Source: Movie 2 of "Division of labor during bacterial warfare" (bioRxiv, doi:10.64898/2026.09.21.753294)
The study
The authors use single-cell time-lapse microscopy, microfluidics and simulations to study colicin E2, a plasmid-encoded antibacterial toxin. Its operon, controlled by the SOS (DNA damage) response, encodes the toxin, an immunity protein and a lysis protein.

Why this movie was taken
To follow colicin promoter activity and cell fate in single lineages, with the reporter on the same plasmid as the toxin, so both experience the same copy-number changes. E. coli MG1655 grow in a "mother machine": narrow trenches (25 µm long, 1.5 µm wide) perpendicular to a main channel supplying fresh rich medium at 37°C. Red: mKate2 from the constitutive PrpsL promoter, marking cells. Yellow: mVenus from the colicin E2 promoter (PcolE2), reporting its activity. No added toxin-inducing treatment is stated. Two rows of trenches, top and bottom; the dark band between is unlabelled (probably the main channel). One frame every 3 min, clock 0 to 321 min. Scale bar 10 µm.

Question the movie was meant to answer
How does colicin promoter activity vary between cells and over time, and how does it relate to each cell's fate?

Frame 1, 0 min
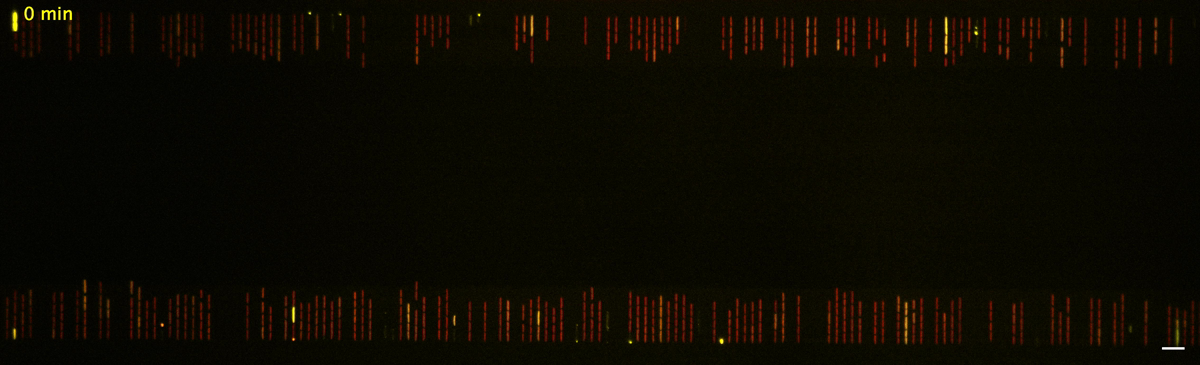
Each trench holds one E. coli lineage. The cell at the closed end stays put while its descendants are pushed toward the main channel, which feeds them and washes away the overflow. In colicin systems generally, the repressor LexA keeps the operon off. DNA damage activates RecA, which triggers LexA self-cleavage and derepresses the promoter. The producer makes colicin E2, a DNA-cutting toxin, along with an immunity protein that blocks it, and the lysis protein releases the toxin, usually killing the cell. The movie asks which cells fire without added inducer, and whether they then recover or die. Because the PcolE2 reporter shares the toxin's plasmid, mVenus tracks both promoter activity and gene dosage.

At the start, most cells carry mKate2 with little mVenus, so repression largely holds, and the gaps between stacked rods show that these lineages have been dividing. A minority are already strongly on, including an intense, elongated signal in the upper row and a shorter one in the lower. In the close-up, a whole trench of separate cells shares raised mVenus beside dim neighbours. Relatives probably inherited stable reporter, extra plasmid copies or a shared induction; one frame cannot separate these, nor show that a bright cell will lyse.

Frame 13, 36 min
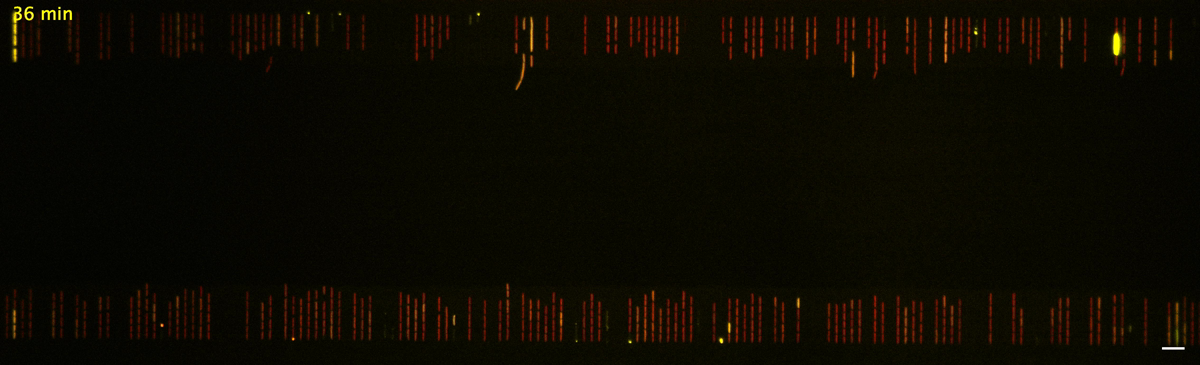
The colicin promoter is switching on in single cells. Toward one end of the upper row, a cell goes from unremarkable to clearly mVenus-positive between 6 and 12 min, then climbs to saturation by 36 min while being pushed toward the channel. Dim cells stay beside it in the same trench, so the trigger is probably internal, such as spontaneous DNA damage freeing the operon from LexA. Its apparent swelling is probably mostly glare.

High reporter does not mean prompt death. The bright upper-row lineage seen earlier keeps growing and dividing while its mVenus fades, as expected if promoter activity falls and stable protein is diluted. In the upper row's first trench, one intense cell gives way to a string of bright cells, probably descendants. The bright lower-row cell moves to the trench mouth and disappears by 30 min, better explained by washout than lysis.

A long, moderately bright filament also bends into the channel at 36 min; SOS-blocked division is a likely cause.

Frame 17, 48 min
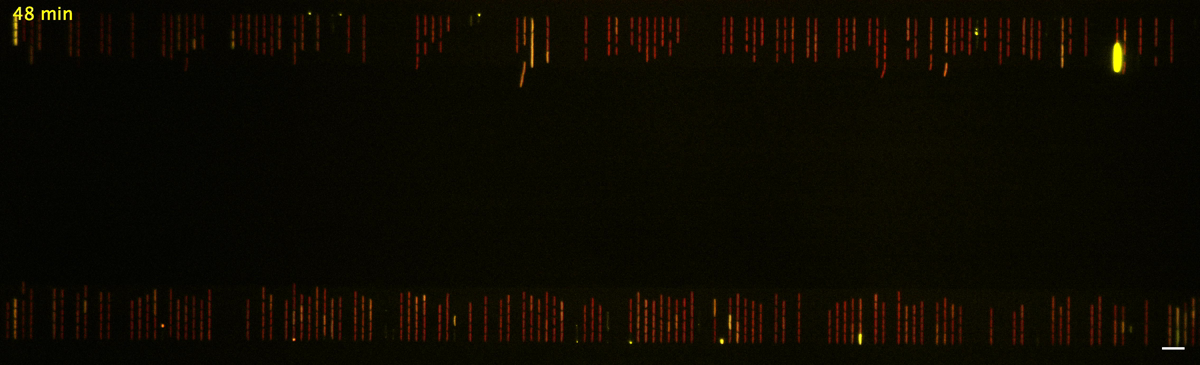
The saturated upper-row producer keeps growing instead of lysing. From 36 to 48 min it slides toward the channel, apparently lengthens, and loses the dim cell that lay ahead of it at the mouth. Glare adds to its outline and could hide a septum, but elongation without division would fit SOS. A dim relative remains behind it, so induction is still confined to one part of the lineage.

A second cell now fires, at the closed end of a lower-row trench: mVenus is faint at 45 min and strong by 48. Because this cell is not readily flushed out, its later disappearance would be better evidence of lysis.

A bright lower-row cell near its trench mouth vanishes between 39 and 42 min, again probably washout. The protruding filament gives way to a shorter, straighter piece, through either division or replacement by a sibling. In the upper row's first trench, the bright stretch shortens, probably through loss of reporter-rich descendants.

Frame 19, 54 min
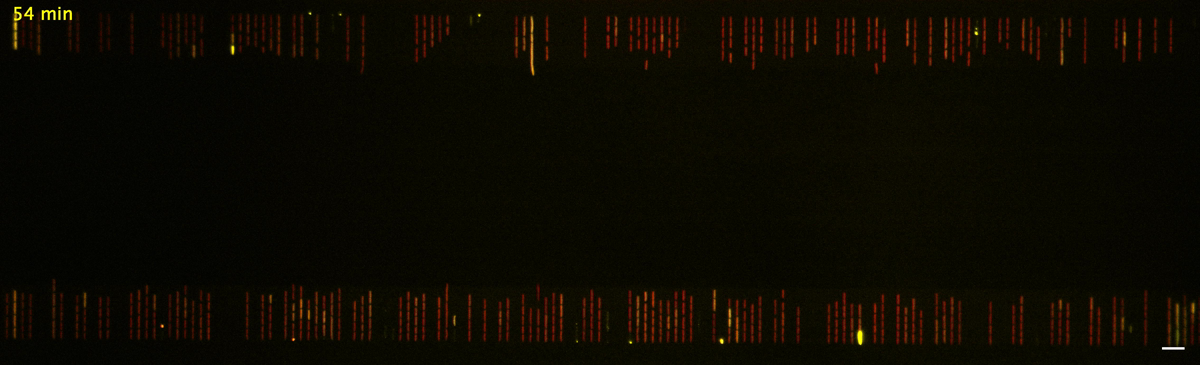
The strongest producer ends its run: the saturated upper-row cell is intact at 48 min and gone by 51, while its dim relative stays deeper in the trench and neighbouring lineages carry on. Lysis is plausible after roughly 40 min of high promoter activity, since the lysis protein shares the operon. But the cell was still an evenly growing, smooth rod whose tip had passed the trench mouth, and it left no residue, so removal by flow is at least as likely.

Induction keeps arising independently. The lower-row closed-end cell brightens further and enlarges, though glare contributes. In another upper-row trench, the cell nearest the channel goes from slightly raised mVenus at 48 min to intense by 54. The cell just behind it, probably its sister, has only moderate mVenus, so relatives already differ in how strongly they respond.

Elsewhere in the upper row, a moderately bright lineage extends to about 27 µm and pokes into the channel. Narrow gaps divide it into shorter inner cells and an outermost filament of about 15 µm. SOS-induced SulA, which blocks FtsZ, may hold back the filament's division, but septation plainly continues behind it. Its intermediate mVenus suggests that delayed division need not accompany maximal colicin expression.

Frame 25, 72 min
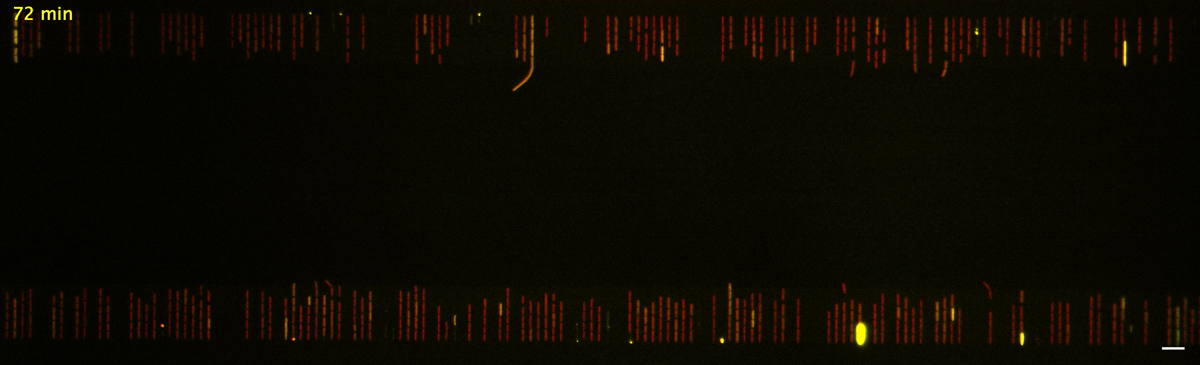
The colicin promoter fires in several more lineages, each on its own. In the upper row, a cell whose mVenus was already rising in the 50s is clearly positive by 60 min and intense by 72, by which time growth has carried it to the trench mouth; another brightens in mid-trench over the same period. In the lower row, a mid-trench cell rises from 60 min, and a closed-end cell appears at 66 and is strong by 72. Dimmer trench-mates remain nearby, again favouring cell-intrinsic SOS events, though plasmid copy number could amplify them.

The first lower-row closed-end producer still has not lysed. Its signal keeps growing more than 20 min after onset, so expression is outpacing dilution or division has stalled; its width, exceeding the trench, is largely glare. The intense upper-row mouth cell vanishes between 57 and 60 min, soon after induction, and leaves no residue, so washout is more likely than lysis.

The outermost filament lengthens slightly, to about 17 µm by 60 min, then bends into the flow. The cells behind it separate clearly by 66 min along gaps that were already visible, so this lineage has been dividing throughout, with division delayed mainly in its outer member.

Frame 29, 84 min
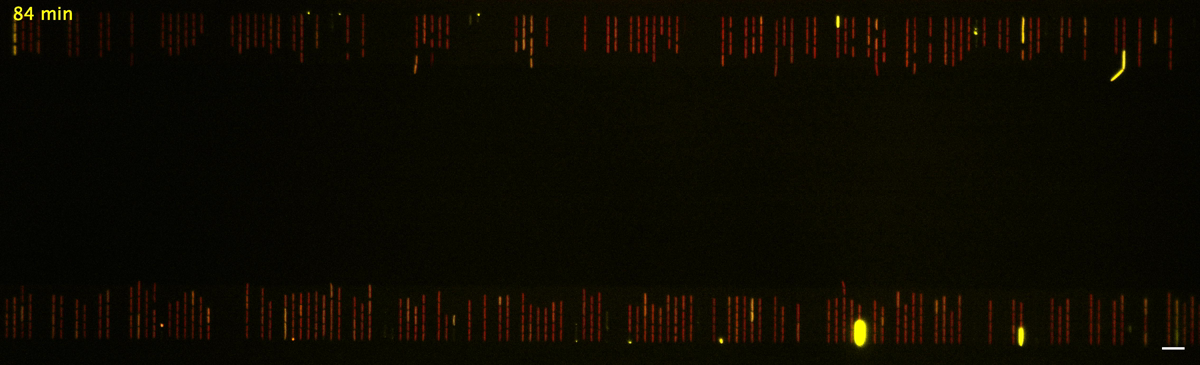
Producers keep growing after firing, and their division is delayed rather than abolished. The intense upper-row cell that had turned clearly positive by 60 min lengthens from about 10.5 to 13.5 µm over these 12 minutes and bends into the flow by 84 min. No septum shows until then, when a slight dip in signal at the bend hints at one. Growth with late division fits SOS-induced SulA restraining FtsZ, and shows this cell remains intact despite high PcolE2 activity.

Two more upper-row cells induce from about 75–78 min: a short one at a closed end and a longer one, also at the closed end of its trench. The longer one already shows a constriction by 84, so strong firing has not stopped it dividing. Neighbouring lineages stay dim.

In the lower row, both closed-end producers persist and strengthen. The first is now over 35 min past onset, so strong promoter activity does not bring immediate lysis; delayed build-up of lysis protein is a possible reason. The mid-trench producer is carried to the mouth and disappears between 81 and 84 min, probably by washout. The older moderate filament's protruding part is gone by 75 min, leaving separate, dividing-sized relatives behind.

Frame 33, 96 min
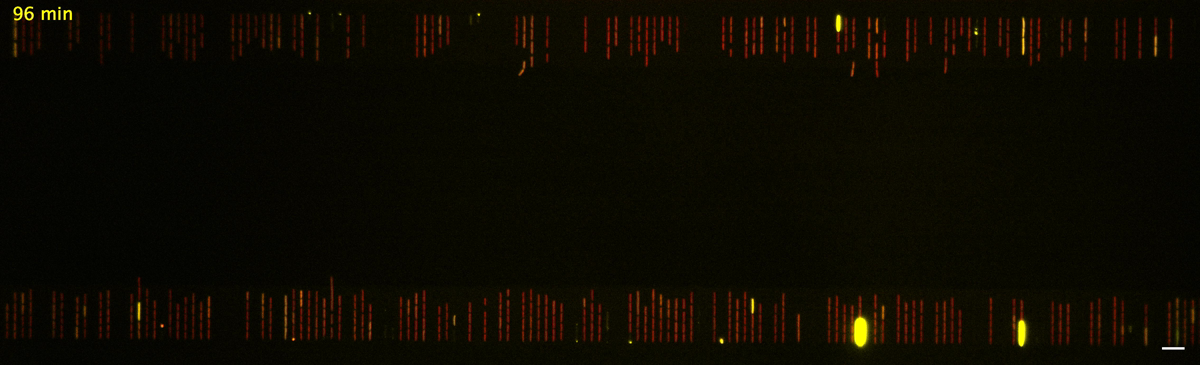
The elongated upper-row producer divides at the trench mouth. Its sharp bend at 84 min, where the signal already dipped, becomes a break by 87, when the outer part is gone and a piece of about 9 µm remains. The kink therefore probably marked a septum, although breakage by flow is possible. The remaining piece lengthens to roughly 10 µm by 93 min, so this strong producer was still growing. It is gone by 96, when it already projected into the channel, leaving washout and lysis unresolved; dim relatives remain behind it.

The longer upper-row closed-end producer also divides. It loses its dimmer neighbour by 90 min, the constriction seen at 84 deepens to a clear gap by 96, and its mVenus stops rising after about 87. Promoter activity is probably falling, so growth begins to dilute the reporter.

Two lower-row cells become intense by 96: one near the mouth climbs slowly over about half an hour, while one in mid-trench rises from about 87 and climbs fast. Spontaneous SOS inductions thus differ in pace as well as strength. All three strong closed-end producers persist, the oldest nearly 50 min after onset, so lysis, if it comes, lags promoter firing considerably.

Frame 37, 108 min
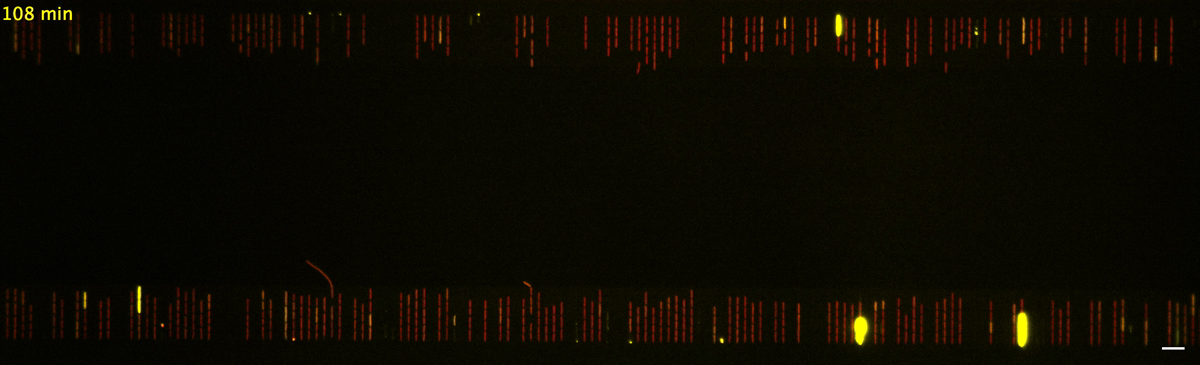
The oldest lower-row closed-end producer may now be starting to lyse, about an hour after its promoter fired. It holds a rod-like outline through 105 min, then by 108 its signal is rounded toward the channel and pinched at the closed end. Glare and saturation hide the true outline, but such an abrupt change suggests a failing envelope, probably from the lysis protein. Washout is unlikely this deep, though the signal has not collapsed.

The other lower-row closed-end producer still lengthens toward the mouth, as does the upper-row one, so they remain intact. A mid-trench lower-row cell brightens and reaches about 12 µm, while another, already near its mouth, is gone by 102, probably washed out. The deep upper-row producer gives way to dimmer segments, suggesting division, dilution and loss of its outer part.

Another lower-row lineage sends a curved filament over 15 µm into the channel with little mVenus, so blocked division and strong colicin expression can be uncoupled.

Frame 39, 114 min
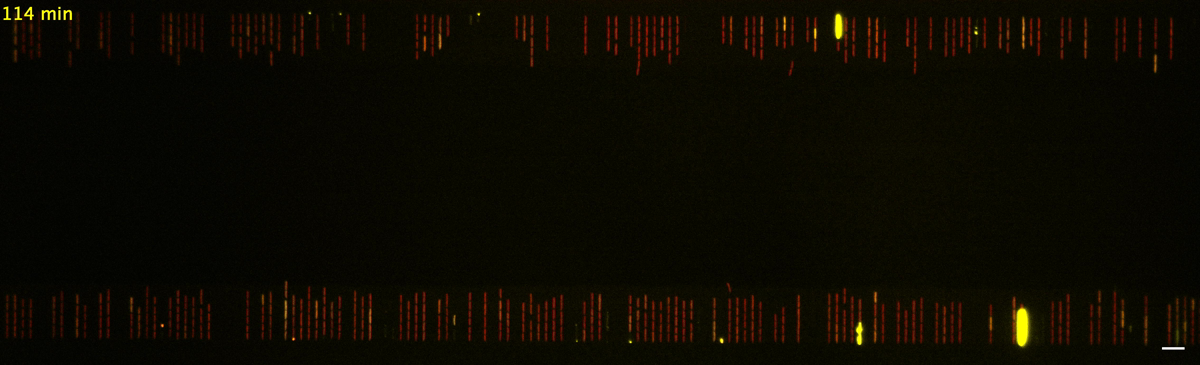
The oldest lower-row closed-end producer lyses, about 65 min after its promoter fired, confirming the suspicion at 108 min. Its signal rounds up further by 111 min, leaving a narrow knob at the closed end, then collapses by 114 to small irregular remnants. The dim trench-mates between it and the channel stay in place, so flow did not remove it. The order, slow deformation and then loss of contents within 3 min, fits lysis protein weakening the envelope until it ruptures; the residue is probably mVenus trapped in the ghost. Those trench-mates look intact at 114 min, probably protected by their own immunity protein.

The other two strong closed-end producers keep their rod shape and brightness, so their delay to lysis is still running. The bright 12 µm lower-row cell is gone by 111 min and a moderate one by 114; both had reached the trench mouth, as had the dim curved filament lost by 111, so washout is likelier. A mid-trench upper-row cell turns mVenus-positive by 114 min, a probable new induction.

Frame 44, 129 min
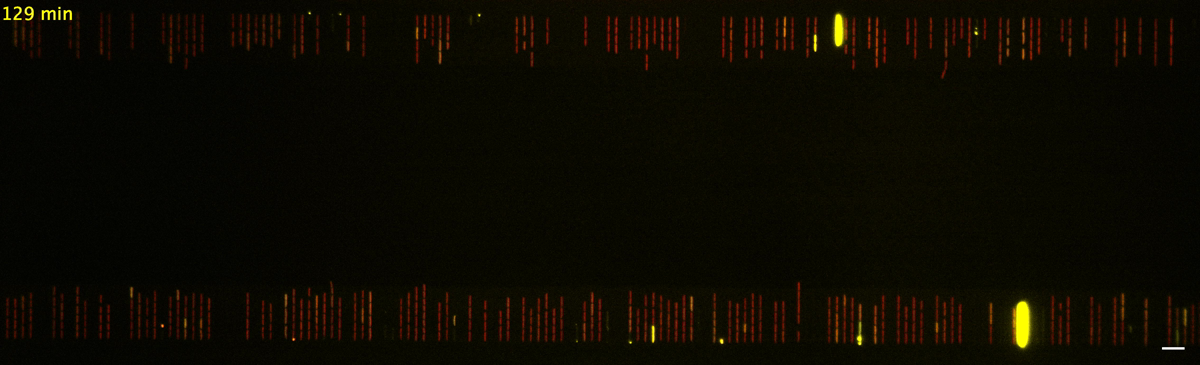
The dead producer's contents drain away slowly after the sudden rupture, but not evenly. Between 114 and 129 min mVenus along the middle of its remains falls by about half, while bright knobs persist at the closed end. The remains carry no mKate2, so this is a leaky ghost holding trapped or aggregated protein rather than a living cell.

The relative nearest the ghost survives and begins to respond. It is dim at 123 min, then its mVenus starts to climb, clearly so by 129, about 15 min after the rupture, while it stays about 6–7 µm long. Immunity probably spares it from being killed, but some released colicin may still enter and nick its DNA enough to trigger SOS; an independent spontaneous firing cannot be excluded. The cell ahead of it is lost by 123 min, probably washed out.

The two remaining strong closed-end producers keep lengthening and stay rod-shaped. The lower-row one is now just over 60 min past onset, close to the first cell's delay before lysis; the upper-row one is at roughly 50 min.

The mid-trench upper-row induction suspected at 114 min is real: that cell brightens and elongates steadily. Another lower-row cell fires at a closed end, rising from 120 min and strong by 129, while neighbouring lineages stay dim.

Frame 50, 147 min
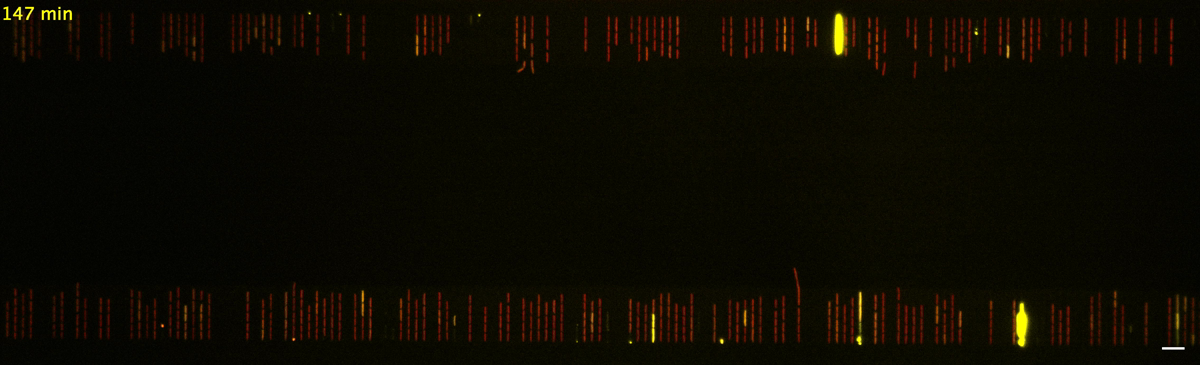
The second lower-row closed-end producer lyses, about 80 min after its promoter fired. It stays rod-shaped and saturated through 141 min while its elongation slows to well below that of dim neighbours, and shows a faint point toward the channel at 144. By 147 it has shrunk to a bulge with narrow ends and has lost most of its glare, which tracks total mVenus better than the saturated core. A failing envelope that ruptures within one 3 min interval fits the action of lysis protein. The first cell deformed at about 60 min, so the delay varies between cells. Cells in the adjacent trench look unchanged.

The cell beside the first ghost has now clearly fired. Its mVenus roughly triples between 129 and 147 min, and it grows from about 7 to 13 µm without an obvious septum. Firing plus filamentation is what SOS would produce, and colicin released by its lysed relative is a plausible trigger, though timing alone does not prove it.

The upper-row closed-end producer, about 70 min past onset, still lengthens as an intact rod. The mid-trench upper-row producer develops a gap by 135 min, loses its outer part by 138, and its remainder is gone from near the mouth by 147, suggesting division and then washout. The lower-row cell induced around 120–126 min stops brightening by about 135 and divides in two, so a strong pulse need not lead to lysis.

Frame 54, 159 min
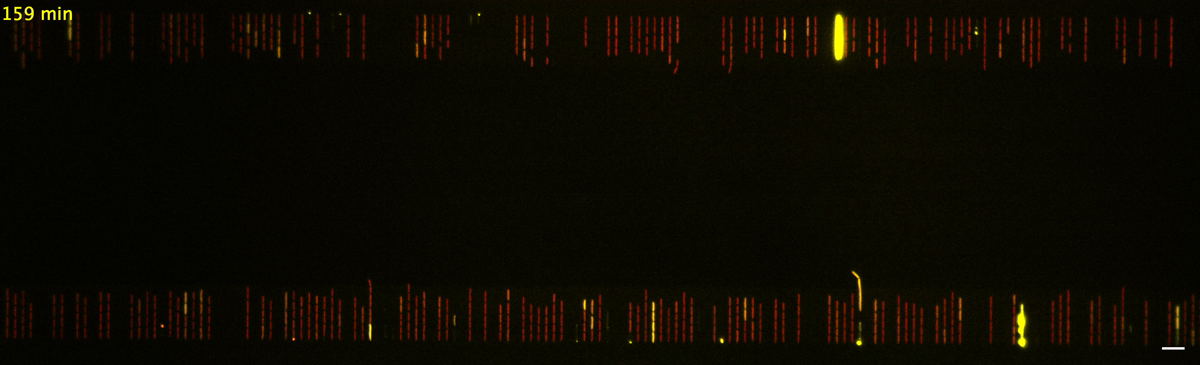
The second lower-row producer is now a leaking ghost. After its rupture by 147 min its glare roughly halves again by 159, and the bulge narrows into knobs that are brightest at the closed end. Slow leakage of mVenus trapped in a broken envelope, perhaps partly aggregated, fits this tail after a fast collapse. Its trench held no relatives any more, so no neighbour was left there to respond. The upper-row closed-end producer, about 80 min past onset, still lengthens as an intact rod.

The relative that fired beside the first ghost keeps growing, from about 13 to 16 µm, and bends into the channel by 159 min, detached from the mVenus-rich, mKate2-free ghost behind it. Gaps appear in its outer part only by about 156, so its division was delayed but not abolished. Its mVenus has levelled off well below that of the cells that lysed, so this secondary response stays moderate.

Another lower-row closed-end lineage, on since about 120 min, now consists of four bright cells whose mVenus is beginning to fall: it has survived a strong pulse by dividing. A cell at yet another lower-row closed end rises from 150 min and is bright by 159, a new induction.

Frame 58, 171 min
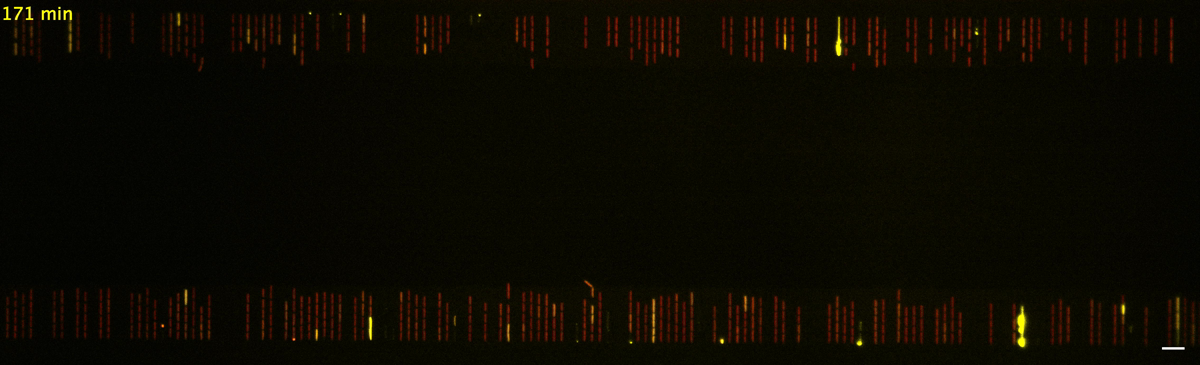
The third strong producer now lyses, roughly 90 min after its promoter fired. This upper-row closed-end cell is still a saturated rod at 162 min, but its elongation had slowed to less than half the pace of dim cells over the preceding quarter of an hour. By 165 its signal has narrowed slightly and a faint mVenus streak extends from its channel-facing end, probably the first leakage through a failing envelope. By 168 the rod has collapsed to a bulge near the trench mouth with a thin tail toward the closed end, and this remnant persists at 171, probably a ghost retaining some protein. Neighbouring lineages show no visible change.

All three long-followed, extremely bright closed-end producers have therefore failed, at roughly 60 to 90 min after onset, after accumulating far more mVenus than the producers that divide and fade. Very high accumulation seems to commit a cell to lysis with a variable delay.

The bent relative of the first ghost is gone by 162 min, probably washed out. Its trench then holds only the ghost and no mKate2-positive cell, and both other lysis trenches are likewise empty. When the producer at the closed end dies after its relatives have been pushed out, the lineage ends.

The lower-row closed-end cell noticed at 159 brightens and lengthens to about 10 µm, confirming induction, and two more lower-row cells turn mVenus-positive by 168–171.

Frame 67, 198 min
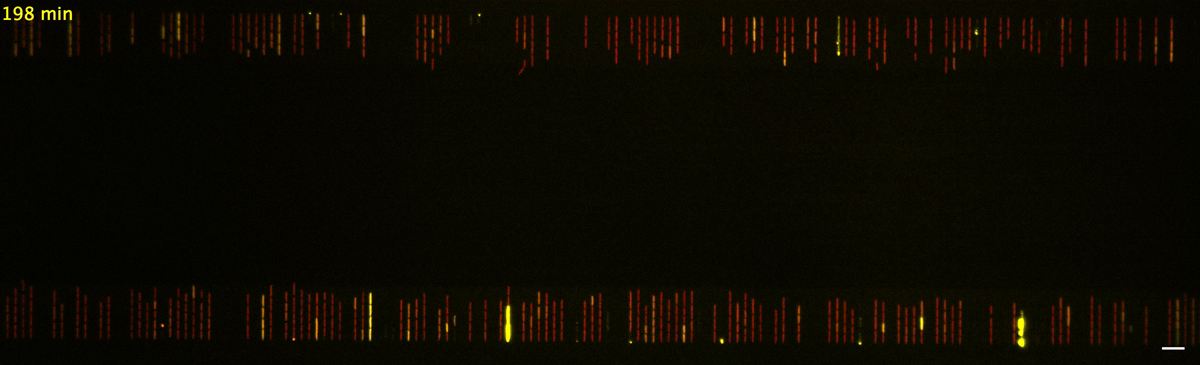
The colicin promoter fires strongly at another lower-row closed end, with mVenus rising from about 165 min. By 171–177 a gap about 6 µm from the closed end shows that two similarly bright sister cells share this induction. Their combined length grows from roughly 8 to 16 µm by 198, so toxin production has blocked neither growth nor division. From about 195 the sister at the closed end pulls ahead and saturates more heavily. Unequal plasmid number or continuing DNA damage in that cell could explain the split, which makes the pair a good test of the 60–90 min lysis delay. Their dim relatives ahead are pushed toward the channel.

Elsewhere, promoter activity proves less committing. The closed-end lineage noticed at 159 min peaks around 171–174, divides from about 177–180, and by 198 is a string of four cells, about 22 µm in all, with mVenus already falling. A moderately positive lower-row trench likewise keeps separate cells while its mVenus fades. Both fit promoter shut-off and dilution by growth. Another mid-trench lower-row cell is positive by 189.

The upper-row producer's remnant dwindles to a thin, spotted streak by 198, supporting lysis; the lower-row ghost shrinks only slightly. A bright cell near a lower-row mouth is gone by 180, probably washed out.

